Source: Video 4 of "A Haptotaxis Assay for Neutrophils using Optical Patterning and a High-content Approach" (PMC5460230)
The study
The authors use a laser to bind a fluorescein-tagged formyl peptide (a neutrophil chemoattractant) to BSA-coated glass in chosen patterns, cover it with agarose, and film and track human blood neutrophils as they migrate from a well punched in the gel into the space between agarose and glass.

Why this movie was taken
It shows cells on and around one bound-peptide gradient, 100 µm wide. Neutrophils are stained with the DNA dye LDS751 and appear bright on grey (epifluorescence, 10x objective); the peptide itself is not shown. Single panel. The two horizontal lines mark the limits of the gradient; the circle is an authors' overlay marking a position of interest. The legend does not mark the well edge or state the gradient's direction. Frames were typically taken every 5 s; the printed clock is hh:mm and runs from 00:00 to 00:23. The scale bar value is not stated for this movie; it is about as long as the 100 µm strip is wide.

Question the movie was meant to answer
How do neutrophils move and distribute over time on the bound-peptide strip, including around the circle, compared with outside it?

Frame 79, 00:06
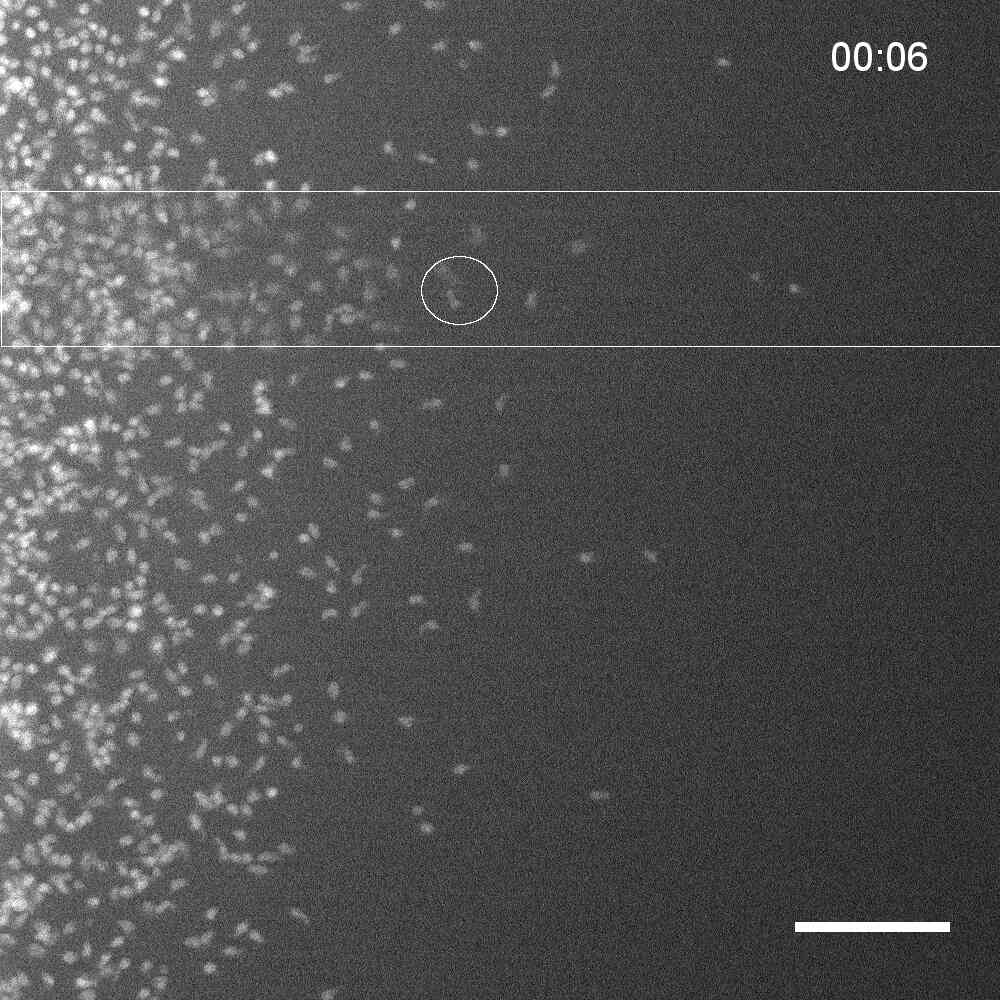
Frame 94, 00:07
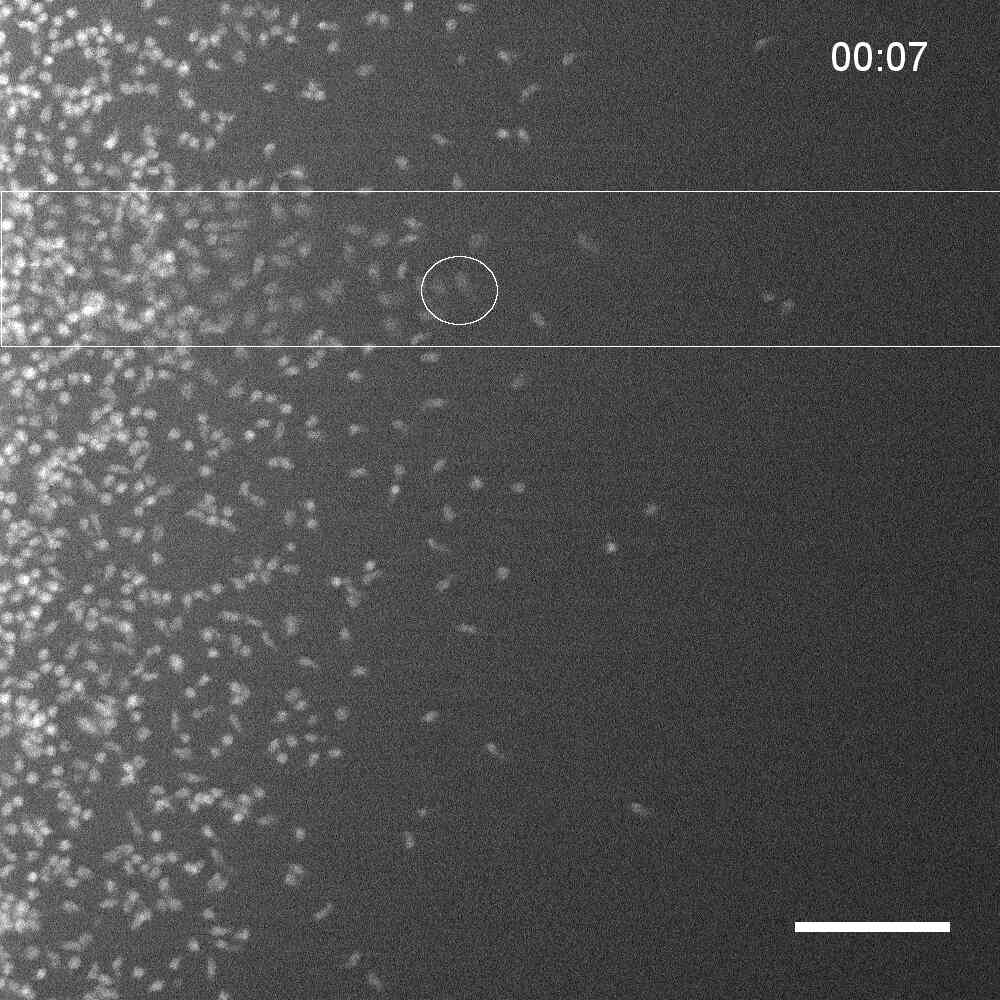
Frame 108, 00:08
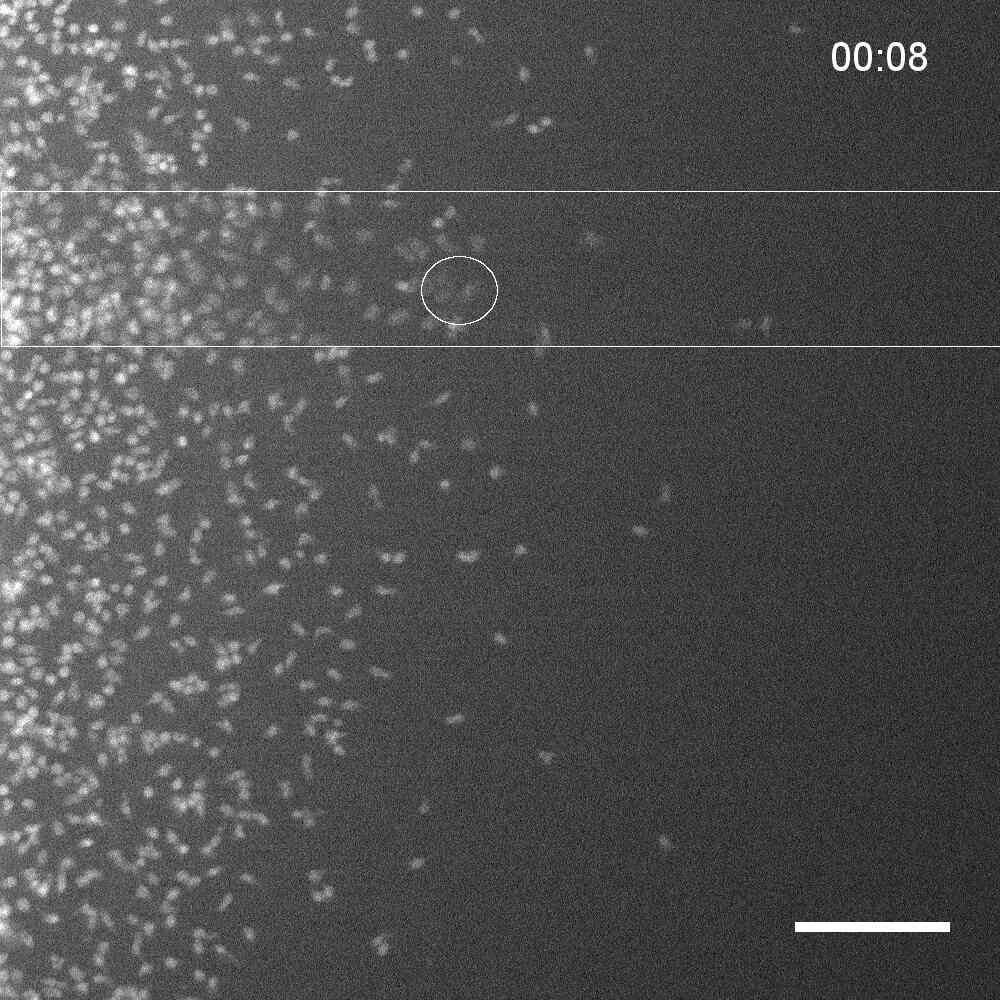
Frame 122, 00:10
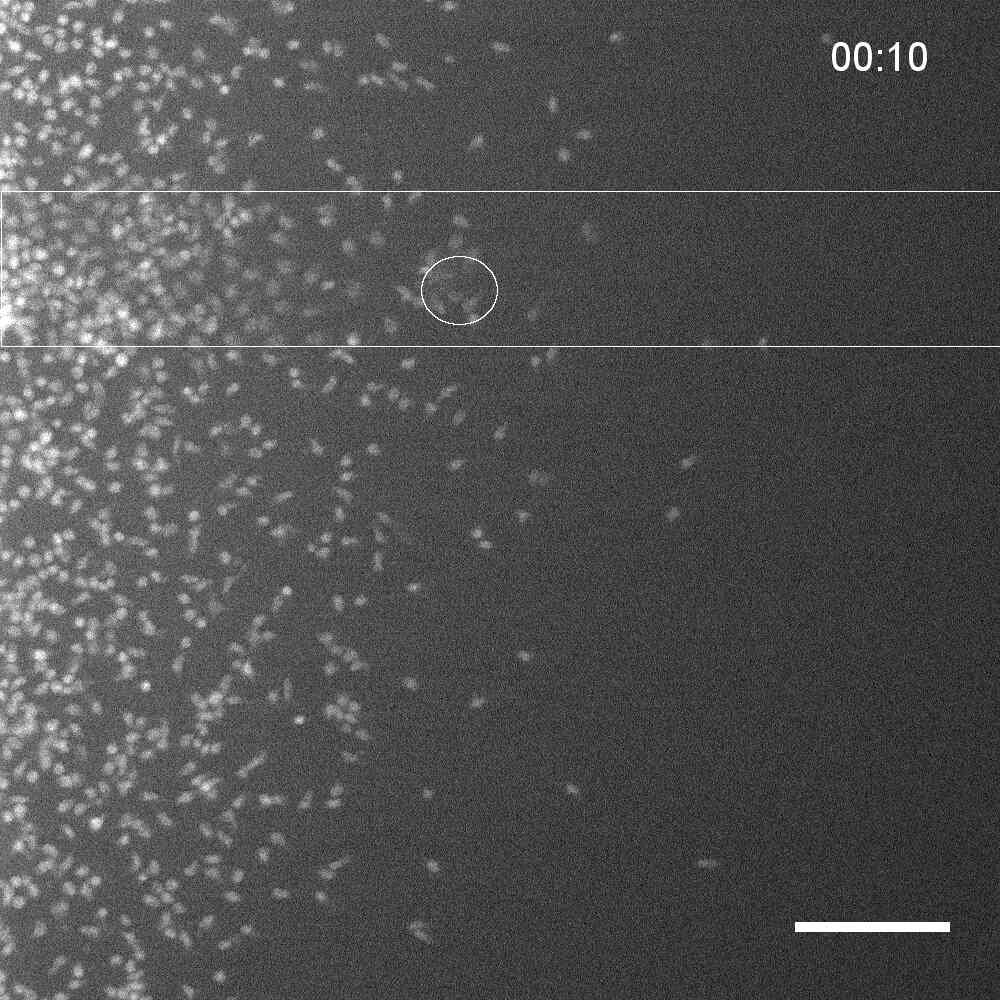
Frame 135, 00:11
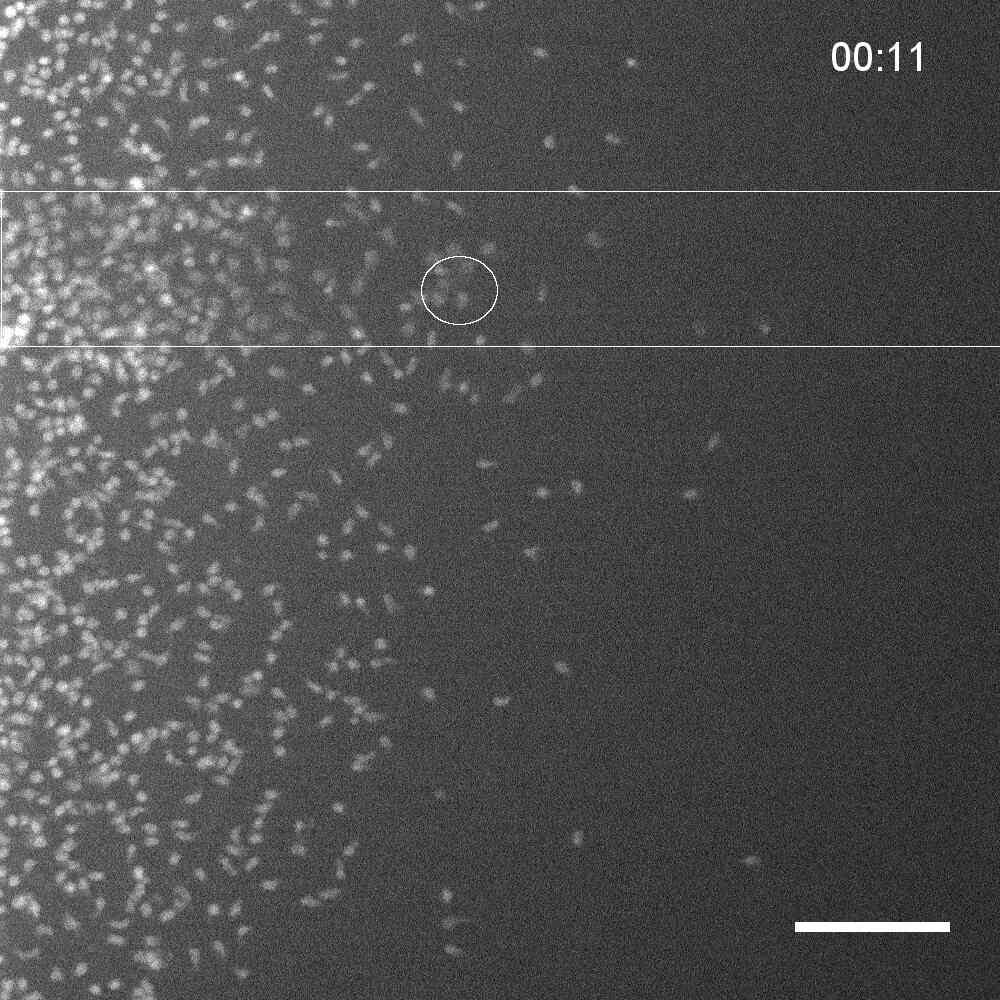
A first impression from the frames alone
Neutrophils outside turn toward the strip before touching it, and the bias appears only after cells collect there. Seen: from about 00:06 pioneers from both flanks bend toward the strip and several enter, while headings before 00:05 are mixed. The earlier track measurements put this drift within roughly 120 µm of the border. Known: small molecules diffuse over such distances in well under minutes. Inference: peptide shed from the glass could already be present at 00:00, so a delayed onset would favour a cue made by arriving cells, such as LTB4, or a gradient carved by cells degrading peptide. Bound peptide alone cannot steer cells before contact. Few flank cells were this far out early, many later ones turn away, and the onset is therefore uncertain.

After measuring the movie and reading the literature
White cells drift toward a bait strip beforehand
In one movie, neutrophils crawling up to about 120 µm outside a strip of glass-bound bacterial-type peptide drift on average toward it before touching it, but the claimed late onset is not shown, because too few early cells exist to prove or exclude it and many of those already move inward.

What could not be tested comes first. The peptide is not imaged here, there is one strip in one movie, no blocker was used, and the strip already carried 14 detected outer cells at frame 1. No other movie of the paper has bare glass beside a single strip. The cause of what follows is therefore untested.

What is seen: neutrophils outside the 100 µm peptide strip drift toward it before contact. At x>350 px, excluding tracks that had entered the strip, inward drift is 4.2 [2.7,5.9] µm/min at 15-60 µm (n=100 track pieces) and 3.2 [1.8,4.8] at 60-120 µm (n=134). It fades beyond about 120 µm, though at x>430 it reaches 180 µm. Both flanks agree. Neither of the two virtual strips fully clear of the real one attracts. They show outward drift instead, and cells at the bottom of the field move down at about 5 µm/min, so other drifts of this size exist. Turning is weaker evidence: only forward-moving cells after frame 79 show it.

The late onset is not shown. Of 17 early track pieces, 13 end nearer the strip, two of which began at its border; of nine that began 60-120 µm away, six do. Early drift at x>350, 3.8 [1.4,7.0], matches late drift, 3.6 [2.1,5.3], and no slope with time or strip-cell number is detected. Against this, drift at x>250 and x>430 rises over time, some early subsets are flat and early turning shows no bias. A modest rise cannot be excluded.

My inference is a diffusible cue, about 60%. Speed halves and nuclear contrast falls at the drawn lines, and published profiles have steep edges, so bound peptide should not reach cells 60-120 µm away. Released or unbound peptide and an LTB4-type relay remain equally open. Peptide faintly beyond the lines, or field-wide drift, could explain part. Video 5 shows no significant pull across a concentration step, which speaks against a general effect.

The source paper does not report this in the text, captions or figures I examined; it holds that covalent linkage prevents a soluble gradient. The movie raises a question about that without disproving it. The nearest paper I opened, on swarming at printed bioparticles, shows attraction before contact through neutrophil-made signals; LTB4 also extends the range of fMLP. What is left as new is one off-strip case around bound formyl peptide. Few-cell seeding, released-peptide measurement and BLT1 block would settle the source.

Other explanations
1. Onset only after cells collect (first reader). FOR: x>250 and x>430 drifts rise over time, early turning and some early subsets are flat. AGAINST: 13 of 17 early track pieces end nearer the strip, early drift 3.8 [1.4,7.0] at x>350, no significant slope with time or count. Not shown, not excluded. Likelihood 20%.
2. Peptide beyond the lines, felt by contact. FOR: peptide not shown in this movie; slight slowing 10-30 µm outside the lower line. AGAINST: steep edges in Fig. S1; speed and contrast change at the lines. Explains 15-30 µm better than 60-120 µm. Likelihood 15%.
3. Field-wide drift unrelated to the strip: crowd repulsion, trail following or an unseen neighbouring pattern. FOR: 5 µm/min downward drift at the bottom and outward virtual strips; authors infer crowd repulsion. AGAINST: convergence from both sides peaks at the real strip. Likelihood 15%.
4. Outward movement from a round well. AGAINST: it diverges and cannot converge from both sides. Likelihood 3%.
5. Tracking artefact. FOR: fragments, no hand scoring. AGAINST: two tracker settings agree; entries visible by eye. Likelihood 3%.
Rival 1 concerns timing and can be true together with a diffusible cue.

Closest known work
Nearest: PMC8152805 (opened at passages): human leukocytes recruited radially to printed bioparticle clusters, scouting to about 15 min, then recruitment by neutrophil-made attractants. Same: attraction to an immobilised target before contact. Differs: particles, and a clear delayed phase that is not shown here.
PMC8262914 (opened at passages): fMLP-responding neutrophils release exosomal LTB4 that extends recruitment range. Same: possible relay. Differs: soluble fMLP, blocked experimentally.
PMC5460230 (source, opened): same movie; on-strip accumulation only.
PMC5098208 (opened at passages): dendritic cells on photobleach-patterned CCL21, washed after patterning. Differs: cells, ligand; passages read do not describe attraction off the pattern.
PMC7372224, PMC4711796: abstract or reference listing only.
What is left as new: the off-strip drift around a photobleach-bound formyl-peptide strip, in one movie.

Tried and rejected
Delayed onset: not shown, not excluded. Dependence on local strip-cell number: none detected. Radial outflow cannot explain convergence. Turning bias over all cells: not significant. First Video 5/Video 2 script returned nothing; Video 5 redone, no pull found; Video 2 not analysed. Video 1 null discounted for overlay contamination.

